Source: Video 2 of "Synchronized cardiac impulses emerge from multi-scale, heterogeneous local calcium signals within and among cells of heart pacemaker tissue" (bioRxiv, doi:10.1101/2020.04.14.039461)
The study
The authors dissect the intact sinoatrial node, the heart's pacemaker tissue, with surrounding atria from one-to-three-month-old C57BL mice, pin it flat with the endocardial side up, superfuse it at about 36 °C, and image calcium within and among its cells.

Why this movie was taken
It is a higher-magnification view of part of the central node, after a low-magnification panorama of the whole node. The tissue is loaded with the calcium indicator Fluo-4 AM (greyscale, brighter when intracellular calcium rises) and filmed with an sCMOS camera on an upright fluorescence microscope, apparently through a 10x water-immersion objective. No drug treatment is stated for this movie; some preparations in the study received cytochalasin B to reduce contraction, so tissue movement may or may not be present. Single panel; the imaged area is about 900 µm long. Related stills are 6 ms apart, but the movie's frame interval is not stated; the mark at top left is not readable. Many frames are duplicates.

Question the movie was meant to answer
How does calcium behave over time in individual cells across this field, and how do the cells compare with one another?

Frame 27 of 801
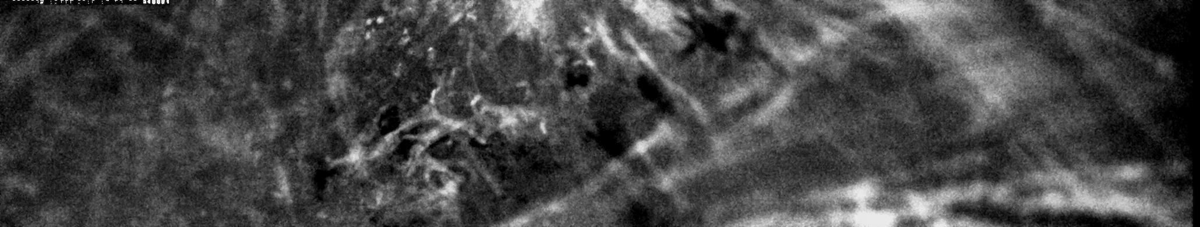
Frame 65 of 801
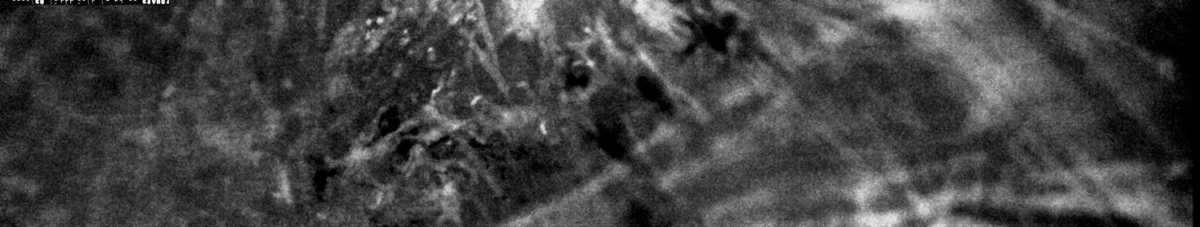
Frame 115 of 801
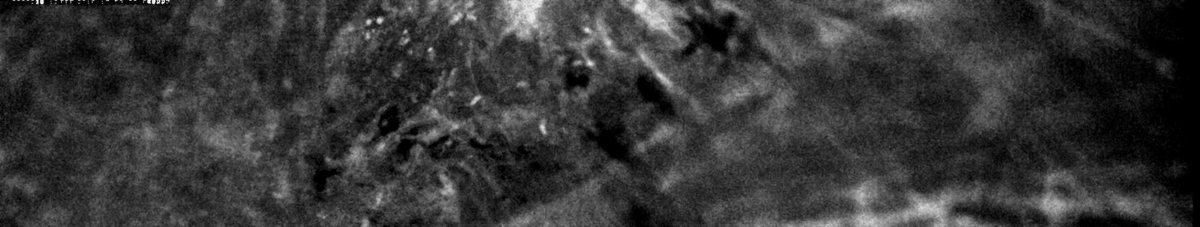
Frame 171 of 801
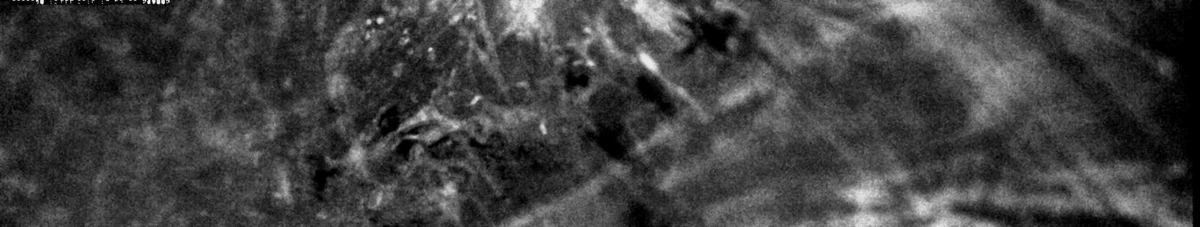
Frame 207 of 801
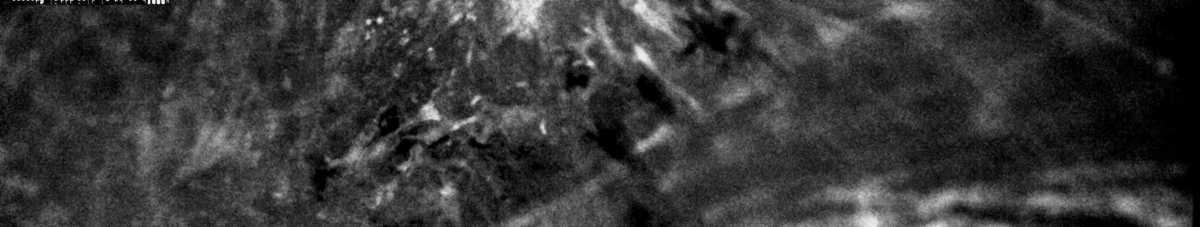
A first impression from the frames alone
Neighbouring strands alternate large and small calcium transients in antiphase, locked to beat parity for all fifteen beats. Seen: some strands brighten two to three times more on even beats, while adjoining strands brighten more on odd beats, and parity was never seen to slip. Inference: this could be spatially discordant calcium alternans. It could also be two mutually refractory sets of cells each firing at 1:2, so that the group covers every beat between them. The second reading would mean that a tissue rhythm is carried by cells running at half that rate. Blur cannot separate a small transient from a silent cell sitting in its neighbours' light.

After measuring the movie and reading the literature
Neighbouring pacemaker-region strands take turns on alternate beats
In one film of one mouse sinoatrial node, 34 patches of tissue gave a large calcium signal only on alternate beats, 15 on odd beats and 19 on even beats and often side by side, through all fifteen beats; why they do so is not tested.

The test that would decide the cause, voltage in the same cells, cannot be run on this movie, and the only other movie long enough to look for a repeat, Video 1, was not above its shuffled null (7.9% against a maximum of 8.4%). What follows rests on one film of one preparation.

What is seen is clear. At the edge of this sinoatrial node, strands take turns. Thirty-four of 34 selected patches, 15 on odd beats and 19 on even, keep every large transient above every small one for fifteen beats. Selection makes that count partly circular, but pixels chosen on the first eight beats keep their sign in the last seven in 93-97% of cases. The ratio reaches 2:1 in 25 of 34. It is a minority behaviour: 15% of active pixels alternate at 2:1 or more and 53% hardly at all. Odd and even sums over the field differ by 0.3%, though the bundle's differ by 7% and single beats vary more. Three network or strand sites depart from a strict two-beat pattern.

Motion explains little: 0.04 pixel between odd and even beats over the strands, and at most 6% of the bundle pattern, despite an apparent bundle shift of up to 0.58 pixel. The beat interval does not alternate.

Are the small beats real or neighbours' light? Both, it seems. By eye, 6 of 12 line profiles have no off-beat peak of their own, 5 are ambiguous and 1 has one. A shape fit has a median near zero, but 19 of 34 values are negative, so it is biased low, and 8 of 34 keep 0.15-0.39 of the large beat.

Large beats in 10 of 10 strands measured rise within three file frames of the tissue upstroke with sub-frame jitter, suggesting a common drive. I lean to discordant calcium alternans under an action potential on every beat (about 50%). True 1:2 firing of two sets is nearly as likely (about 40%). Cell borders and depth were not resolved, so nothing here is shown cell by cell.

The paper has the ordinary part: it reports alternans in ROIs 5, 6 and 13 and plots them in Fig 4C, without a common time mark. It also mentions 4 Hz beside 7.3 Hz in another figure. I found no statement that neighbours are of opposite parity; the published version could not be opened. A model predicts opposite phases at single-cell scale, usually coarsening with time. What remains new is the strand-by-strand opposition in an unpaced node.

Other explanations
1) Two sets each firing at 1:2 (about 40%). For: the 6 of 12 profiles without an off-beat peak; low-rate cells in the paper; the four-beat-like start of (437,166). Against: residuals in 8 of 34 fits and one clear profile; it needs quiescent strands beside firing ones in the bundle (coupling there is inferred). Undecided: needs voltage.
2) Mixture, alternans in the bundle and 1:2 firing in the network: compatible, shared between the two figures above.
3) Parity-linked motion or focus (about 4%): shift 0.04 px in the strand area, gradients explain at most 6%; the 0.58 px bundle shift speaks for it but may itself come from alternating brightness. 
4) Independent half-rate pacemaking (about 4%): onset locking is against it. 
5) Sampling or duplicated frames (about 2%): constant interval, no duplicates in frames used.

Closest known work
Nearest: the source preprint 10.1101/2020.04.14.039461 (read in part), same movie, alternans reported per ROI. Left as new: opposite parity of neighbouring strands, the near-equal odd/even sum, and the share of off-beat light that is blur. Its published form PMC9665107 could not be opened, so it may contain these.
PMC3877395 (opened in part), a model: calcium alternans forms out-of-phase regions on the length scale of a single cell, and a cell can stay trapped out of phase. Same kind; differs in being simulated, rapidly paced tissue, and its small coupled groups usually coarsen to one phase, which speaks against lasting cell-scale patterns.
PMC4290493 (opened in part): differing Ca transients in adjacent myocytes of intact mouse heart; not alternans. It cites Aistrup 2006 on alternans in intact rat heart, not read (a lead).
PMC9780451 and PMC8259512 (opened in part): SAN cells with differing rates or silent; no opposite parity in the passages found. PMC3390356, PMC5655020, PMC7641277: not opened.

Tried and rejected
Motion, alternating beat interval and chance selection (split halves, shuffled beats) do not explain it. Parity reversal between halves: none at patch level. Repeat in Video 1: not significant. Videos 4-6: at or below null. Shape fit: biased low, unusable for single bundle patches. Onset of small beats: too noisy to tell blur from own signal. Not run: voltage, rate change, cell segmentation, matrix factorisation.

